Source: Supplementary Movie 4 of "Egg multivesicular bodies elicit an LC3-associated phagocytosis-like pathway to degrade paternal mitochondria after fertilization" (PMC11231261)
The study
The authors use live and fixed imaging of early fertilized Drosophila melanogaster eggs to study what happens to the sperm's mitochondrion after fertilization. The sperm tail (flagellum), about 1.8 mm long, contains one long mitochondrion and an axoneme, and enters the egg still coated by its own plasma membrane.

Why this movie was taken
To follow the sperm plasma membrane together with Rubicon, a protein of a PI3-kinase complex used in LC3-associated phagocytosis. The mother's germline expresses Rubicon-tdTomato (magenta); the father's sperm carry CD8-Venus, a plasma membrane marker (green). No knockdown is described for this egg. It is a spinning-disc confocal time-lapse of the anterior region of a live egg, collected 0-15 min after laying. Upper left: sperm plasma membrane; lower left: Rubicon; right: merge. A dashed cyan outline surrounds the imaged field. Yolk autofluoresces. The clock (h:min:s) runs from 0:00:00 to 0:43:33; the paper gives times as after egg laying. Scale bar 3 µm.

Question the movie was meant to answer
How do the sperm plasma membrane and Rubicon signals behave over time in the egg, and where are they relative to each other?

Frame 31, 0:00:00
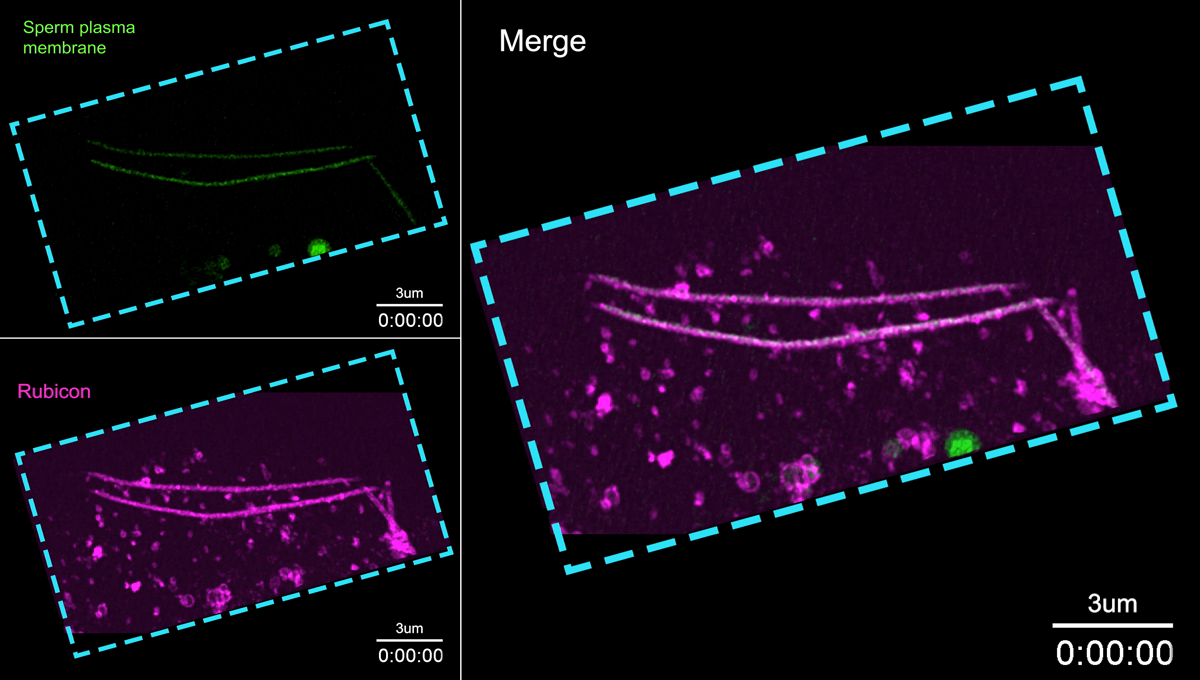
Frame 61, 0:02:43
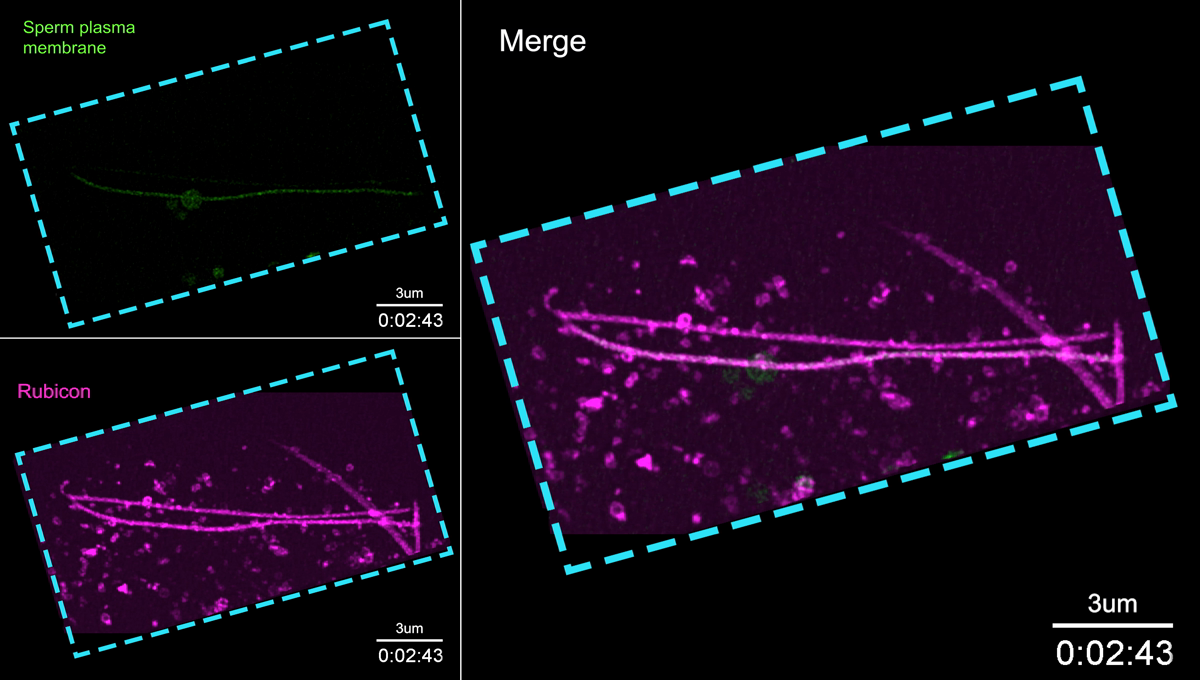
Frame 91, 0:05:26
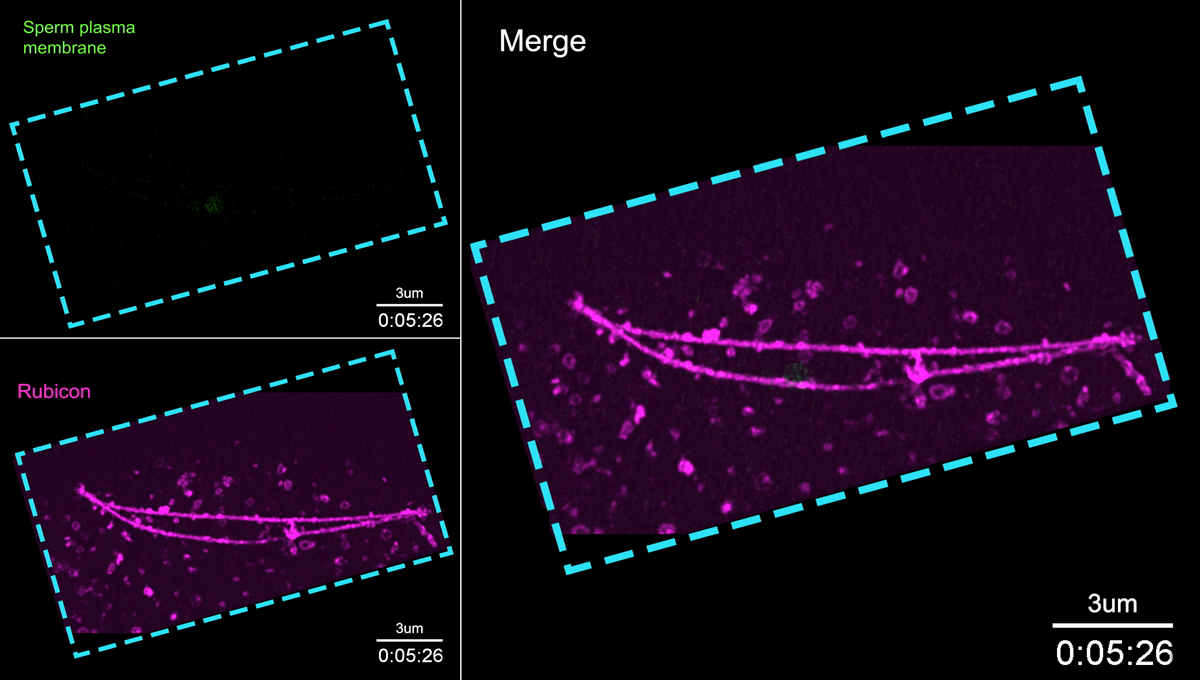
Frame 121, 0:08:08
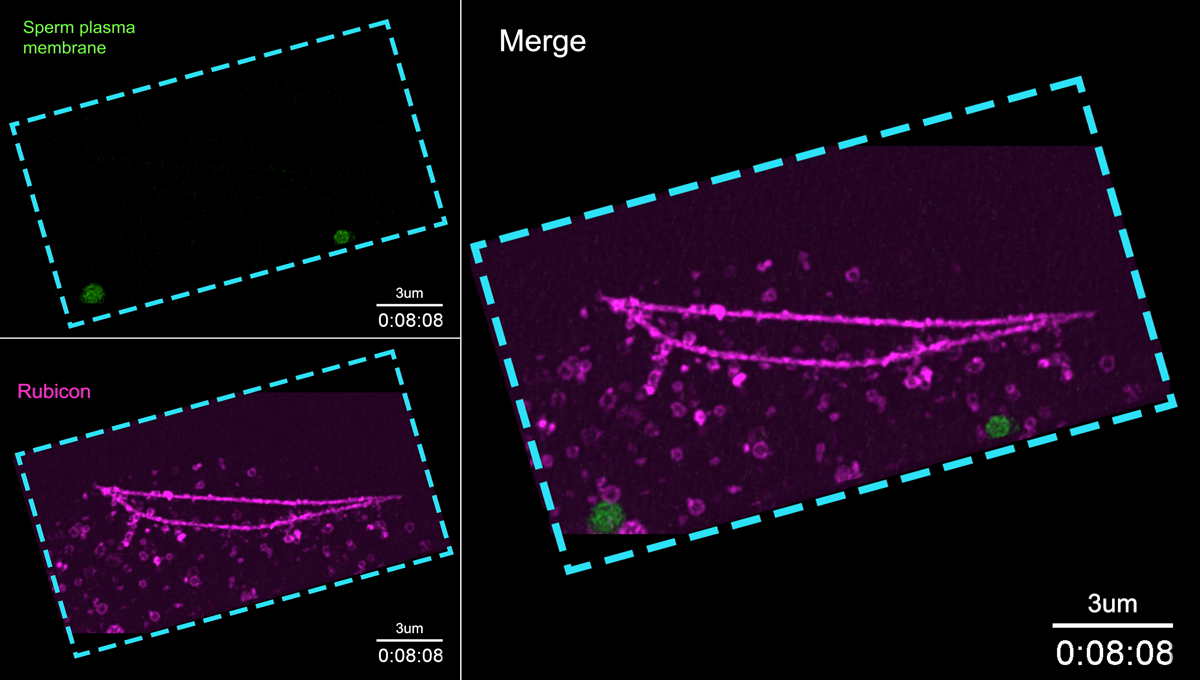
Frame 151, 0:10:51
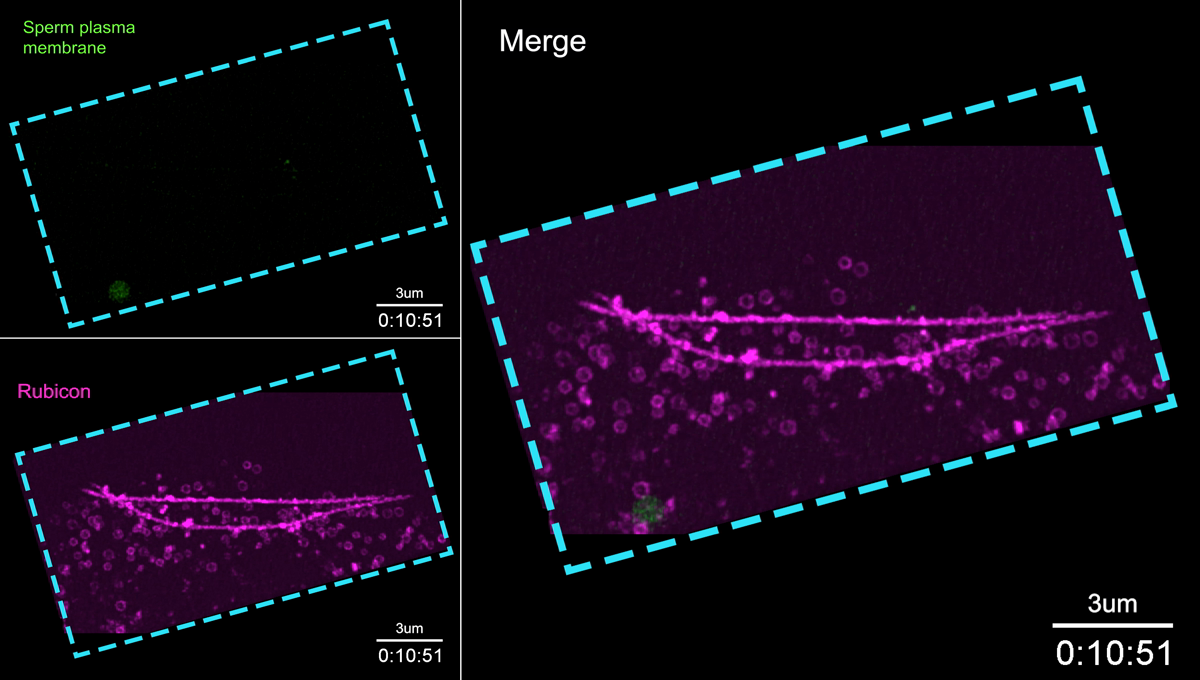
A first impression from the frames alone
Rubicon coat grows while the paternal membrane marker vanishes, then outlasts it by over 20 min. The frames show Rubicon on both stretches rising to about one and a half times its start as Venus falls, with free rings ending no brighter. A continuous upper line remains until 0:32:33. Established knowledge: the Rubicon-Vps34 complex acts on an enclosing membrane, and the background says sperm enter still in their own plasma membrane. If that membrane is really gone, the coat needs another support. Inference: it sits on egg membrane wrapped around the tail, on a flattened layer of fused vesicles, or on sperm membrane that remains after CD8 is lost or quenched.

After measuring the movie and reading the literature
Egg vesicle sheath outlasts the sperm membrane marker
In one fertilized fly egg, the marker for the sperm's outer membrane fades within about eight minutes while a Rubicon-coated sheath around the tail brightens and, on one of two stretches, stays visible for about 24 minutes more, which fits the source paper's own model of a sheath made of egg vesicles.

A fly sperm enters the egg wrapped in its own plasma membrane. The first reader saw the Rubicon coat on the tail grow as the paternal membrane marker vanished, then last more than 20 minutes, and asked what supports it. The decisive test, counting membranes around a Venus-negative segment, does not exist in what I read, so the support is inferred.

What is seen: in one egg, both of two stretches brighten as Venus falls, 1.66-fold and 1.52-fold in clipped display units. Free vesicles brighten briefly at 2:43 and then fall back, although they later crowd the line. Venus is close to background on both stretches by 8:08, but the two fade at different times, which argues against simple bleaching. Only the upper stretch outlasts Venus by more than 20 minutes; the lower is lost at about 19. A forced-path control separates the late upper line from chained rings to 32:33 by continuity and straightness, though hardly by median brightness; 35:16 is marginal.

Of three other Rubicon movies, Movie 2 repeats the rise and duration clearly, with a shrinking mask that may inflate it; Movie 7 repeats weakly; Movie 6, six minutes long, shows a slight fall. The membrane marker is only in Movie 4, so the joint event stands at one egg.

The puzzle is already answered by the paper's model. Rubicon lies on the limiting membrane of egg multivesicular bodies, which pack round the tail as a sheath, and the sperm membrane breaks down inside it. Expansion microscopy shows the sheath around a fragmenting sperm membrane, and electron micrographs show vesicles docked and interconnected. The authors use this very movie to say the membrane goes in 8-10 minutes and the mitochondrion in 40-60. The reader's egg-membrane option is favoured; residual sperm membrane as the support is disfavoured, not excluded. Acid quenching alone is unlikely, because antibody staining in fixed eggs also shows loss and Rubicon knockdown prevents it.

Untested: whether loss of the protein tag means loss of the bilayer; whether the sheath is packed or partly fused vesicles, whose topology a reviewer questioned; and whether brightening means more vesicles or more Rubicon on each. The movie's scale bar is probably wrong, since Fig. 4e implies a field about 2.5 times larger.

The nearest paper is the source itself. What is left is an intensity curve and an end time for one egg. Real, but already in the source paper.

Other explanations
1. Venus bleaching alone: about 4%. Against: two stretches in one field lose Venus at different times (22 against 51 at 5:26), and fixed control eggs lack the marker while knockdown eggs keep it. Depth differences are not excluded.
2. Acid quenching with the membrane intact: about 4%. Against: loss is also seen by anti-GFP in fixed eggs.
3. The CD8-Venus protein is destroyed before the bilayer: about 15%, not tested. Neither live signal nor antibody separates these. Compatible with the sheath explanation.
4. Rubicon sits directly on residual sperm membrane or the mitochondrion: about 6%. Raised by Reviewer 1. Against: expansion microscopy shows an outer sheath. Reader's residual-membrane option.
5. Late line is a chain of rings: disfavoured to 32:33 by the forced-path control, though medians barely separate; open at 35:16.
6. Focus or drift makes the brightening: about 5%. The field shifts at each step, and free vesicles also brighten briefly at 2:43, but they fall back while both lines stay high.

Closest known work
Nearest: PMC11231261 (source, opened), same movie and explanation. Left as new: only the intensity curve and coat end time for this one egg.
PMC11581207 (opened in passages): C. elegans polar-body membrane breaks down inside the phagolysosome of the engulfing cell. Same: engulfed membrane is lost inside the host compartment. Differs: a conventional phagosome, no Rubicon measurement in what I read.
PMC10227080 (opened in passages): Rubicon- and UVRAG-dependent phagocytosis of axon debris by Drosophila glia, with Rubicon on phagosomes. Differs: tissue and topology, no vesicle sheath.
PMC5087666 (abstract only): midbody phagosomes in C. elegans.
Wilson et al. 2006, sneaky (not opened; cited in the peer review file).

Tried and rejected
Bleaching as sole cause (stretches differ; fixed-egg data). Ring-chaining as the whole late line (forced-path control; open from 35:16). Hidden repeats (17 distinct images). The first reader's timing at frame 31 (it is 2:43). Absolute sizes (scale bars disagree about 2.5x). Not run: knockdown comparison (Movie 9 not opened; described labels are Atg8a and the mitochondrion); membrane counts, coat exchange by FRAP and a maternal membrane marker (need new experiments).

